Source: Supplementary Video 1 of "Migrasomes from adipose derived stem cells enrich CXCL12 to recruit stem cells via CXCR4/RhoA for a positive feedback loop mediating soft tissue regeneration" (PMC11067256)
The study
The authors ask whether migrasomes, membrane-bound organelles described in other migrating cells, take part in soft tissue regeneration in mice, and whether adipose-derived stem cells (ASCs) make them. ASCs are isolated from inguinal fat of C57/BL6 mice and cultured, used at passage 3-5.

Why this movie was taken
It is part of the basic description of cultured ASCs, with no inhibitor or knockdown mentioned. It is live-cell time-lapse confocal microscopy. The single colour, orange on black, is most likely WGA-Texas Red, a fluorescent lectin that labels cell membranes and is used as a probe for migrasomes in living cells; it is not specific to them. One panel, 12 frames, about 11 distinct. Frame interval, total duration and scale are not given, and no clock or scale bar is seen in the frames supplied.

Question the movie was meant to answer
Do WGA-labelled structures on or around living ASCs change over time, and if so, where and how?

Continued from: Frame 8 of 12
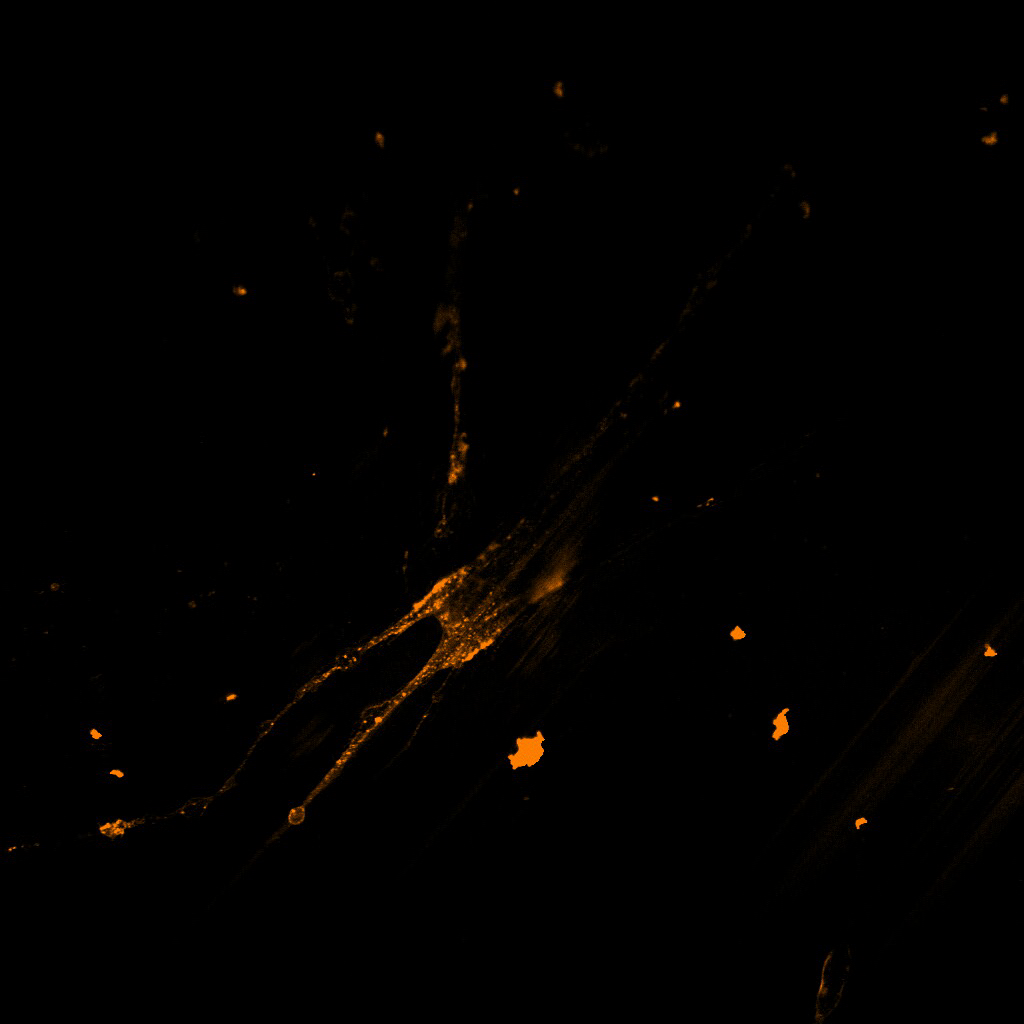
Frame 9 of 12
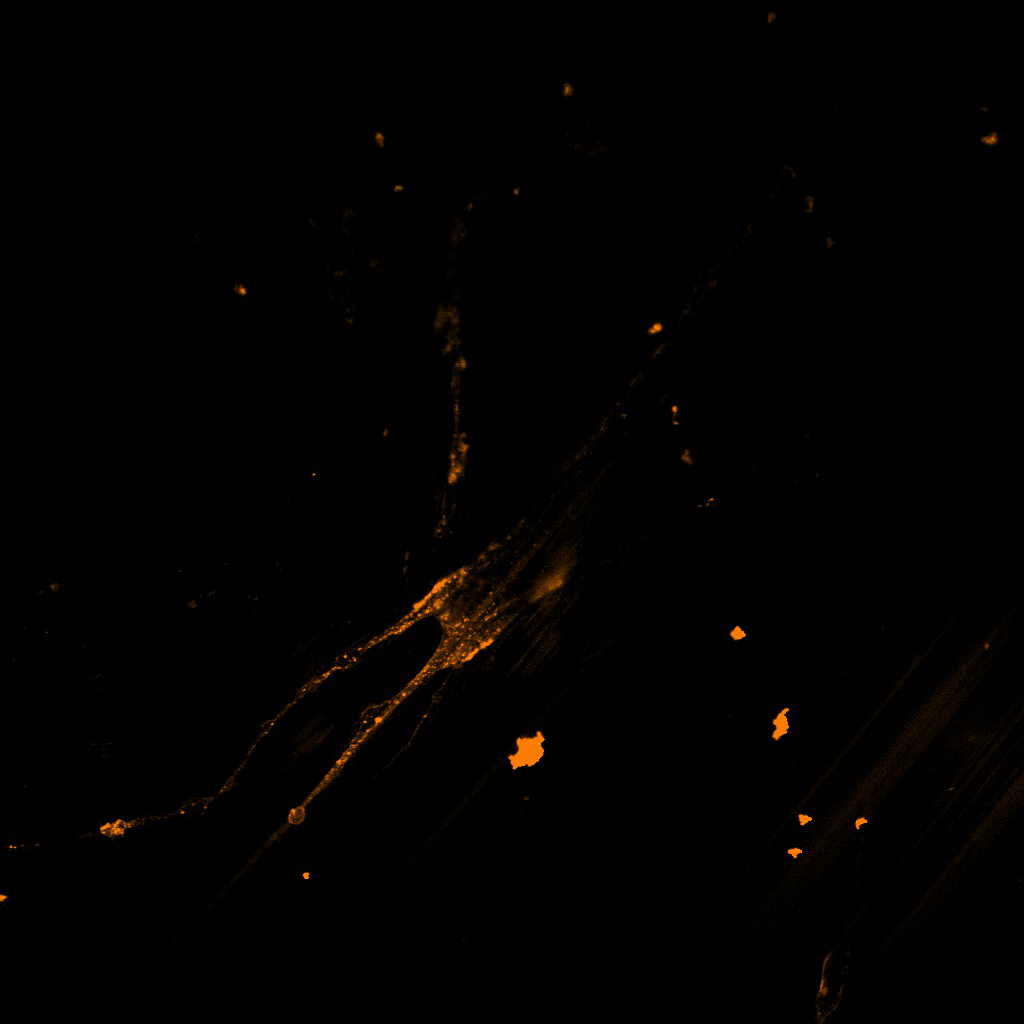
The stem cell keeps its shape and grip, with no visible advance, release or new swelling. The strand beyond the second process's end ring brightens again and can be followed farther. Faint streaked membrane of flat neighbouring regions brightens with it while the body's far extension dims, so a small drop in focus explains this better than growth. The strand therefore probably lies low, against the substrate, as a retraction fibre would. A similar faint line runs parallel to it without any clear swelling, so the strand could also be the edge of a thin, spread cell.

The ring stays attached, its face still filled with WGA signal at both apparent focus levels, which modestly favours labelled membrane inside. The sideways bulge and the clumped swelling also persist.

The compact particles that appeared near the longest process last frame are gone, and others have appeared elsewhere, including one off the strand near the ring. That turnover supports drifting aggregates over migrasomes anchored on fibres.

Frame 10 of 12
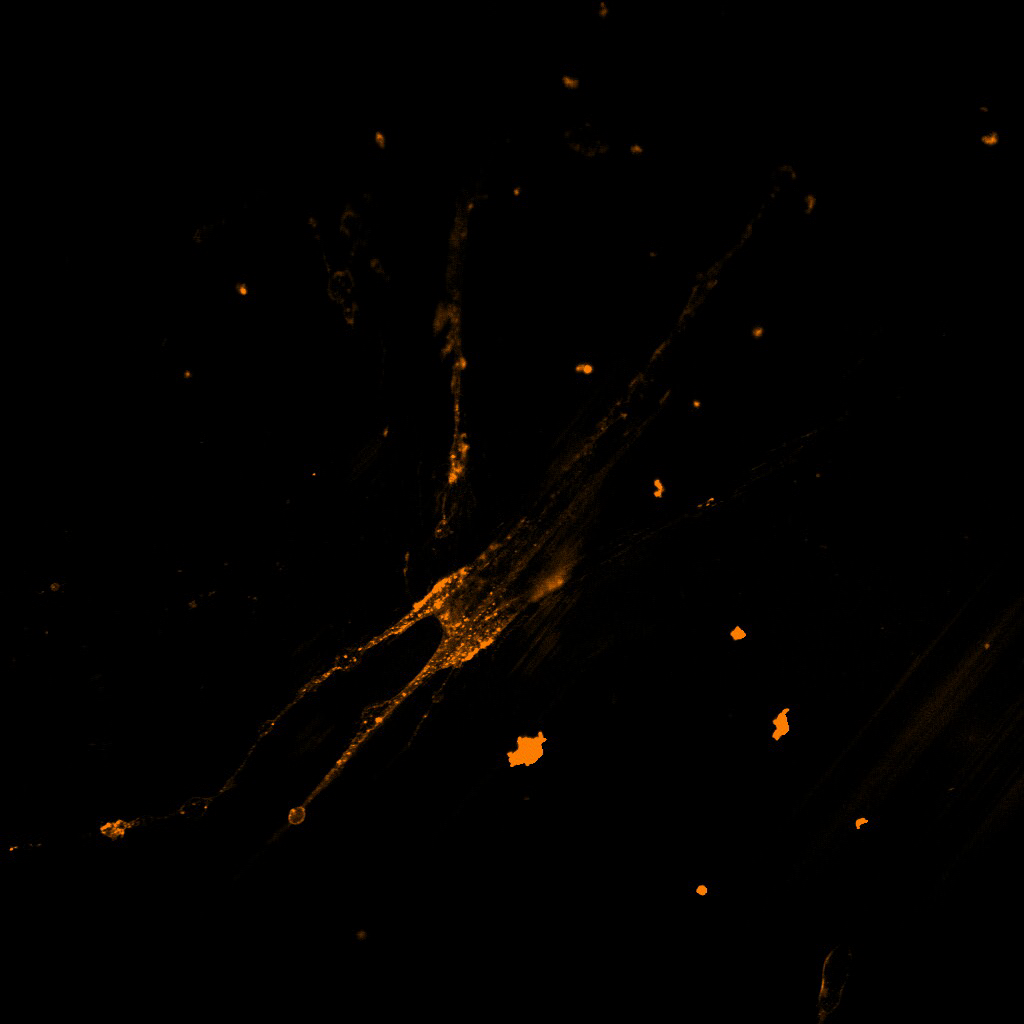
The stem cell again holds its position, and the second process's end swelling reads more clearly as a membrane-bound vesicle. WGA now traces a rounder rim around a dimmer interior, while the strand beyond it fades and the body's far extension brightens, so focus has probably risen toward the vesicle's middle. This weakens my suggestion in frame 9 that its interior holds much labelled membrane; the earlier filled face was more likely a section grazing its surface. The swelling stays attached, without clear growth.

The same shift again brings out a faint, beaded strand running away from the far side of the body, and a small row of bright puncta that has kept its place since the first frame lies on it. Puncta fixed along a fibre are better migrasome candidates than the free particles, several of which have again vanished or appeared. The strand could still be a neighbour's thin process, and the puncta were there before the movie began, so their origin is not seen. The neighbour's tip shows small loops again, probably reappearing with focus.

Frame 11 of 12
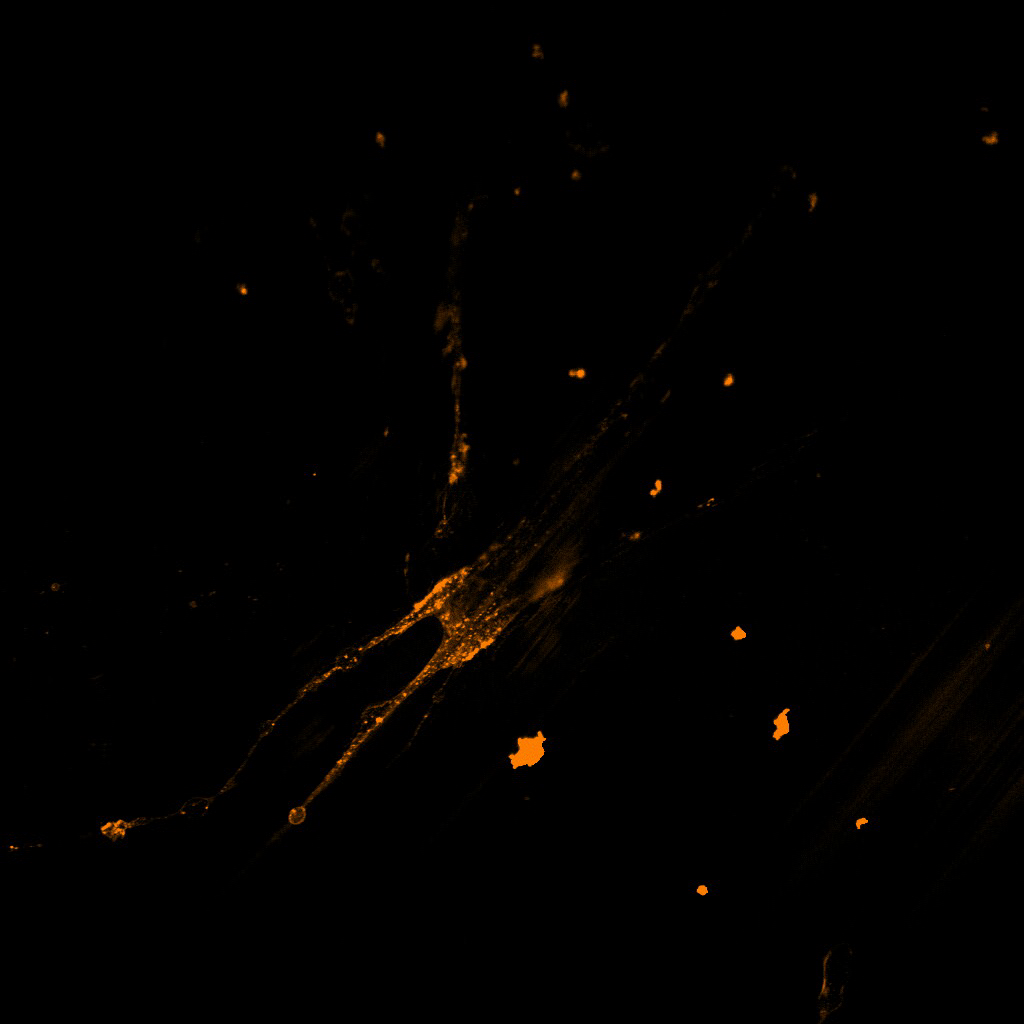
The stem cell holds its shape and grip again, and its fibre-associated structures persist without clear growth or release. The second process's end vesicle stays attached and keeps a traceable WGA-labelled rim, though with slightly more signal across its face. The strand beyond it reads a little more clearly while the neighbour's tip loops fade, so focus has probably dipped again; I would not call this filling. The third process keeps its bead.

On the far side of the body, the small row of puncta stays on its beaded strand for another interval, as expected of anchored membrane. A fuzzier bright particle now lies along the same strand closer to the body. It appears at full size within one interval, so it more likely drifted in and settled than swelled there as a migrasome, which shows that lying on a fibre is not proof of origin.

The compact, bent aggregate near this strand has turned almost in place, so it is probably loosely tethered debris.

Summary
An adipose-derived stem cell keeps its long processes anchored, probably through integrin adhesions, while it draws in one margin and remodels membrane along the processes. No clock is given, so times are frame numbers. WGA outlines plasma membrane, many intracellular or surface puncta, and swellings on the processes. In frames 1-4 the bright edge of the far extension retracts toward the processes by about three diameters of the end vesicle, and the body edge withdraws from the third process, leaving a thin neck; from frame 5 the bright edge partly moves back, then dims. The swellings along the processes round or widen early and then persist. The exception is the swelling at the tip of the longest process, which rounds up in frames 2-3, collapses at frame 4 and has a new beaded strand beyond it from frame 5. The sideways bulge on the second process is present from the first frame to the last. Neighbouring cells also withdraw processes. The stem cell does not clearly migrate, and free aggregates come and go. Migrasomes elsewhere form on retraction fibres as cells move away; that complete sequence is not seen here.

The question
Partly. WGA-labelled structures do change. The longest process's tip swelling collapses, while other swellings along the processes round or widen (mostly by frame 4) and stay. The second process's end vesicle remains attached and widens by about a quarter between frames 1 and 8, then holds. The larger size survives opposite focus shifts, so focus alone is an unlikely cause, while its hollow or filled look does follow focus. A small row of puncta on a faint strand beyond the body stays fixed throughout. These puncta and the end vesicle are the best migrasome candidates, with the third process's bead, on a strand thinned as the body edge withdrew, as a weaker one. The movie shows no clear birth on a retraction fibre, release or uptake, and WGA cannot establish identity.

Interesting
First, the strand beyond the longest process is absent in frames 1-4 but present from 5 onward, through opposite focus shifts, and it follows the collapse of the tip swelling at frame 4. It may be a new protrusion, membrane drawn from that swelling, or a neighbour's contact. I am moderately confident that it is new and have little confidence in its origin. Z-stacks with differently labelled cells would separate these.

Second, a separate cell's process near the field's edge withdraws its tip by about four vesicle diameters between frames 2 and 8, fastest between 4 and 5, and then stops. Faint strands are visible in its vacated track in frames 7 and 9, when focus is low, with no bead seen to swell on them. This may be a retraction fibre left without migrasomes. Confidence is moderate for the withdrawal and low to moderate for the fibre. Volume imaging with a tetraspanin-4 reporter would test this.

Third, the stem cell's margin retracts and then partly recoils while its processes hold, so it is contracting against fixed anchors rather than travelling. That may be why few fibres are drawn out. Confidence is moderate for the motion and low for the link. Actin and paxillin reporters, with myosin inhibition, would test it.

